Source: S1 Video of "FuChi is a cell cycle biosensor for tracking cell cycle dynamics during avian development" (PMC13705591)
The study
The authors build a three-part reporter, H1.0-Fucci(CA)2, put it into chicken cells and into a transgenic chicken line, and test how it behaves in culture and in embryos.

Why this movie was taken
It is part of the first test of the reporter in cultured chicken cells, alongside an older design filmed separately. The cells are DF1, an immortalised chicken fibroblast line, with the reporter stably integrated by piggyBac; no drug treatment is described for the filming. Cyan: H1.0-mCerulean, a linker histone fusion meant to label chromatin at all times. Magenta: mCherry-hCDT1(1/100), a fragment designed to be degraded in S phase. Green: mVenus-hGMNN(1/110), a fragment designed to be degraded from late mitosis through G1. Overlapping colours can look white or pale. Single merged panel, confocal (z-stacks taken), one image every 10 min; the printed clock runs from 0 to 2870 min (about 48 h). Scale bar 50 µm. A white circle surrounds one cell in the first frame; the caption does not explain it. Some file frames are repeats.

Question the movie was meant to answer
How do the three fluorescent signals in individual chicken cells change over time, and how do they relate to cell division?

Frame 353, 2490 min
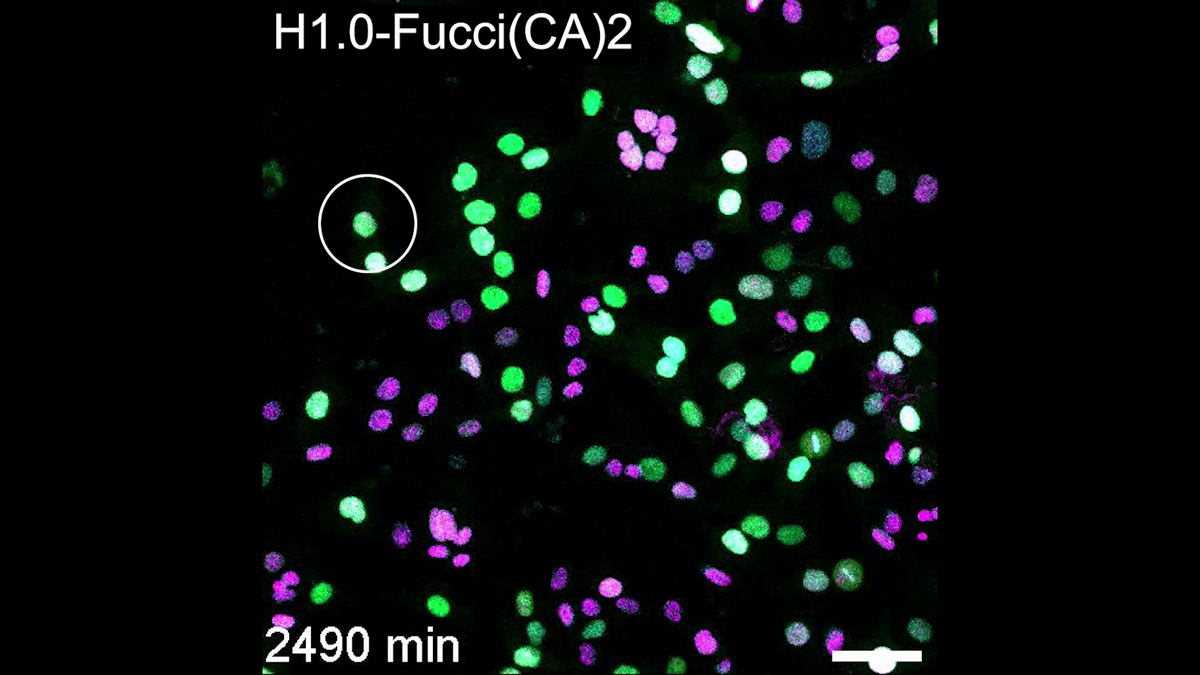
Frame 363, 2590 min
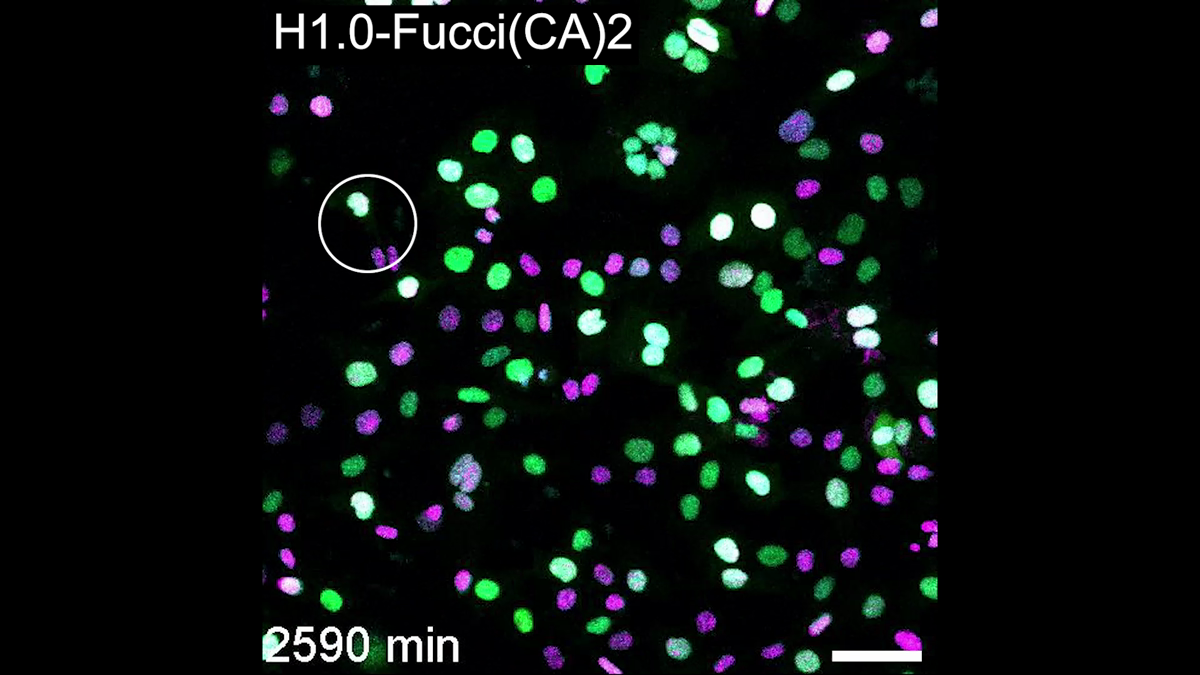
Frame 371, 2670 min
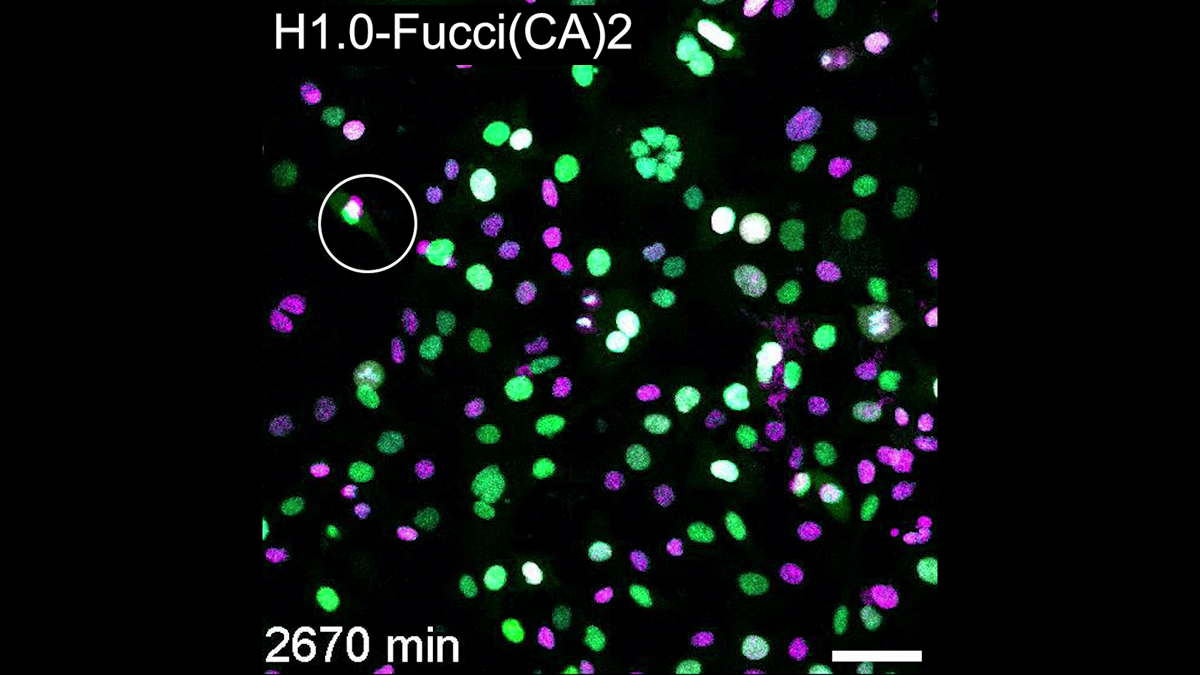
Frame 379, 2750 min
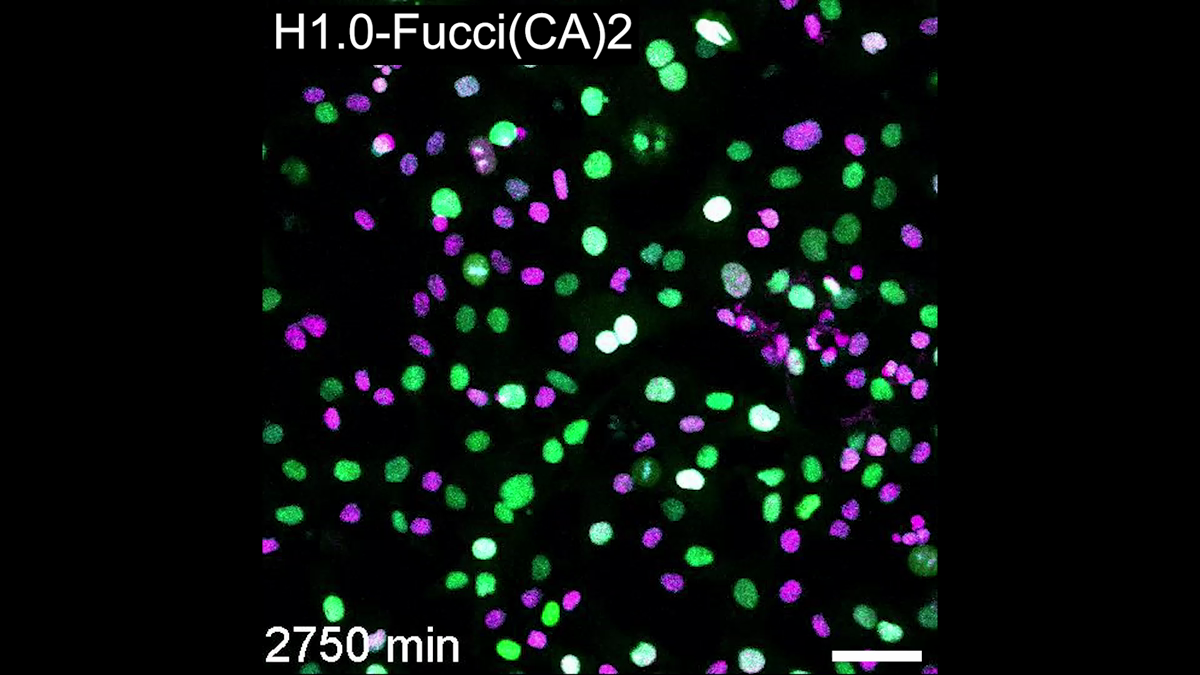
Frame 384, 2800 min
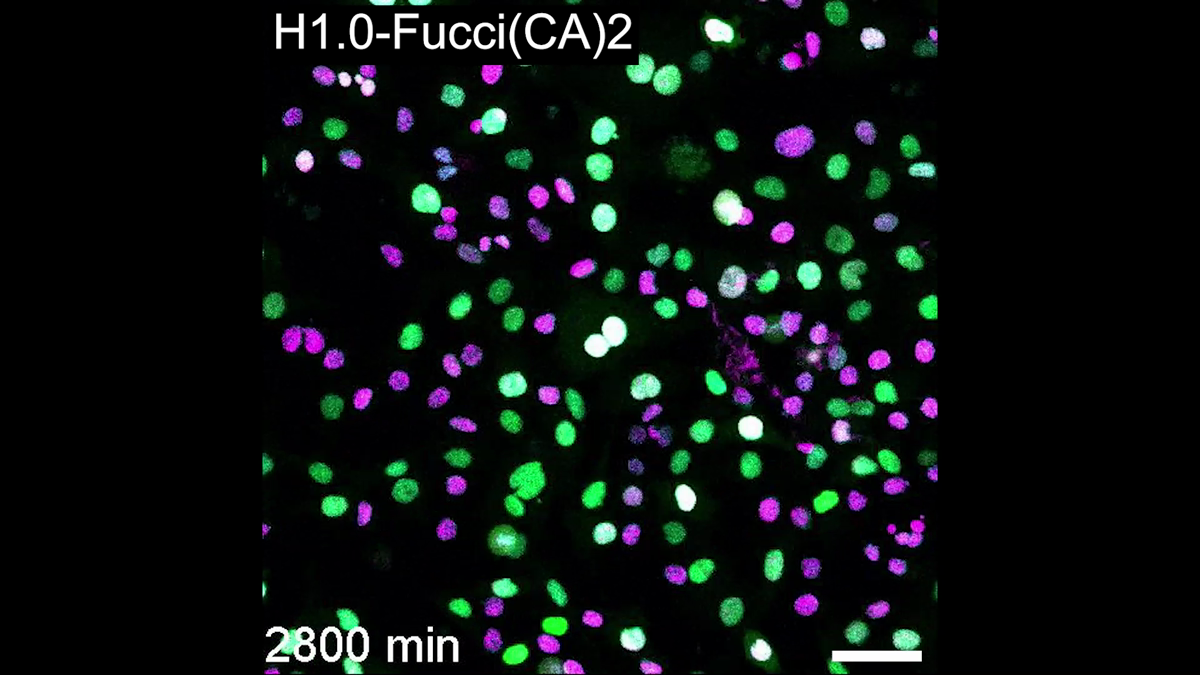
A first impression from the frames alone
One nucleus keeps CDT1 about 90 min longer than its partners in apparently shared cytoplasm. Seen: most rosette nuclei lose CDT1 by about 2540 min while one stays CDT1-rich at 2590 min and joins the others by about 2630 min. Known: CRL4-Cdt2 acts where PCNA is loaded on DNA, so CDT1 loss can be local to a replicating nucleus. Inference: the lagging nucleus may license, import factors or fire origins late, for example because it inherited an unbalanced chromosome set. That would make the rosette a natural test of cytoplasmic versus nuclear control of S entry. An overlying separate cell is less likely, since its later state matches the ring.

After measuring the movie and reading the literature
One nucleus of six loses CDT1 late
In one chicken cell that came out of a failed division with six nuclei, five lost a marker that normally disappears when DNA copying starts, and the sixth kept it about 90 minutes longer, which may mean that it began copying its DNA late, though DNA copying itself was not imaged.

The tests that would settle this, EdU or PCNA for replication and a membrane marker or z-stack for shared cytoplasm, cannot be run on a merged movie. What follows rests on one cell.

That cell was multinucleate and G2-like. It rounded up at about 1850 min, formed a multipolar figure, began to lobe, and then showed six nuclei and several fragments. The nuclei stayed together as a ring through about 600 min of G1. The nucleus that later lags holds its place from frame 297 onward, with a small micronucleus-like body beside it, so it is not a passing cell.

Between 2500 and 2540 min five of the six nuclei lose mCherry-hCDT1, with half-loss within 8 min of each other. The sixth stays on its plateau to about 2580 min and reaches half-loss at 2619 min, 89-97 min late. The fall itself takes about as long as in two partners. The frames are unique and 10 min apart. Red is near the display ceiling, which blurs the onset but cannot create the gap.

Green, which is geminin plus some cyan, begins to rise in the late nucleus with the others. It then levels off from 2530 to about 2590 min and ends slightly lower. The early part fits a cell-wide switch; the plateau does not fit perfect lockstep and leaves room for weaker import. A faint cytoplasm surrounds all six and contracts around them before the cell is lost from view, which favours one shared cytoplasm without proving it.

The CDT1 fragment has the PIP box and lacks the Cy motif, and its destruction needs PCNA at replicating DNA. Late S-phase onset in one nucleus is therefore the best inference, at about 65%. A local lack of Cdt2 activity would look the same. The cause of the delay is untested.

The pattern is not general. Of four multinucleate cells examined, this is the only one with a single late full-sized nucleus. A trinucleate and a two-lobed cell were almost synchronous; a five-body cluster was staggered, with small bodies first. S2 and S3 gave no usable cell in sampled frames.

I found no mention in the paper's searched text, S1 Fig or two response files; the Fig 2 image was not available. Nearest in print, nuclei of one multinucleate human cell accumulate p21 unequally but do not start S phase (PMC8035210), and out-of-step micronuclei and fused cells are known (PMC6721583). The observation is real; its meaning is a probable new case of a known kind.

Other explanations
(1) Local failure of CRL4-Cdt2, or weak import of Cdt2, with replication on time: about 20%. Fits the same pixels; the slower green in this nucleus is compatible with reduced import. Only EdU or PCNA separates it. (2) A partly divided sister compartment within the ring: about 12%. For: the mother lobes at frame 264, and no membrane marker exists. Against: ring order is kept from frame 297, early green timing overlaps, and the ring draws in as one. (3) Overlying unrelated cell: under 2%; the nucleus is in the ring for about 420 min beforehand. (4) Higher starting CDT1: about 1%; with roughly 15-20 min per halving, a 90 min delay needs over 20-fold excess (estimate from display values). (5) Clipping, focus or repeated frames as sole cause: under 1%; frames are unique and neighbouring nuclei in the same projection change.

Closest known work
Nearest opened: PMC8035210. Human RPE1 cells made multinucleate by CENP-E inhibition: p21 rises at different rates in compartments of one cell (n = 3 cells), with no PCNA foci for at least 14 h; its introduction also cites cell cycle asynchrony between micronuclei and primary nuclei. Same: G1/S regulators differ between nuclei after failed mitosis. Differs: S phase is blocked there; here all six nuclei finally lose CDT1, one late. PMC6721583 (opened in passages): micronuclei out of step with main nuclei, and fused CHO cells with nuclei in different phases, fixed cytogenetics. PMC8155957 (opened in passages): mechanism of PCNA-dependent Cdt1 loss. Not opened: PMC10470535 and PMC13408688 (Plasmodium, asynchronous nuclei in shared cytoplasm); PMC6312923 (Cdt2-PCNA binding). Recalled lead not found in searches 29 and 35: asynchronous nuclei in Drosophila polyploid cells. Left as new: a live timing, in one cell, of one full-sized sister nucleus losing a PIP-degron reporter about 90 min after five others.

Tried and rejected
A second ring of four nuclei at frames 17-55 with staggered CDT1 loss: nuclei move independently, so read as separate cells. The green nucleus beside the five-body cluster at frame 138 is an incoming neighbour. The S2 pair of large magenta nuclei did not lose CDT1 in frames viewed. Watershed merged touching nuclei in several frames, so fixed discs with positions checked in six frames were used; the upper-right disc jumps in green at 2590 min, perhaps from tracking. Whether the small tethered body is late too could not be resolved, though it looks purple at frames 359-364. My earlier statement that green rises in lockstep and proves working import was too strong and is withdrawn.

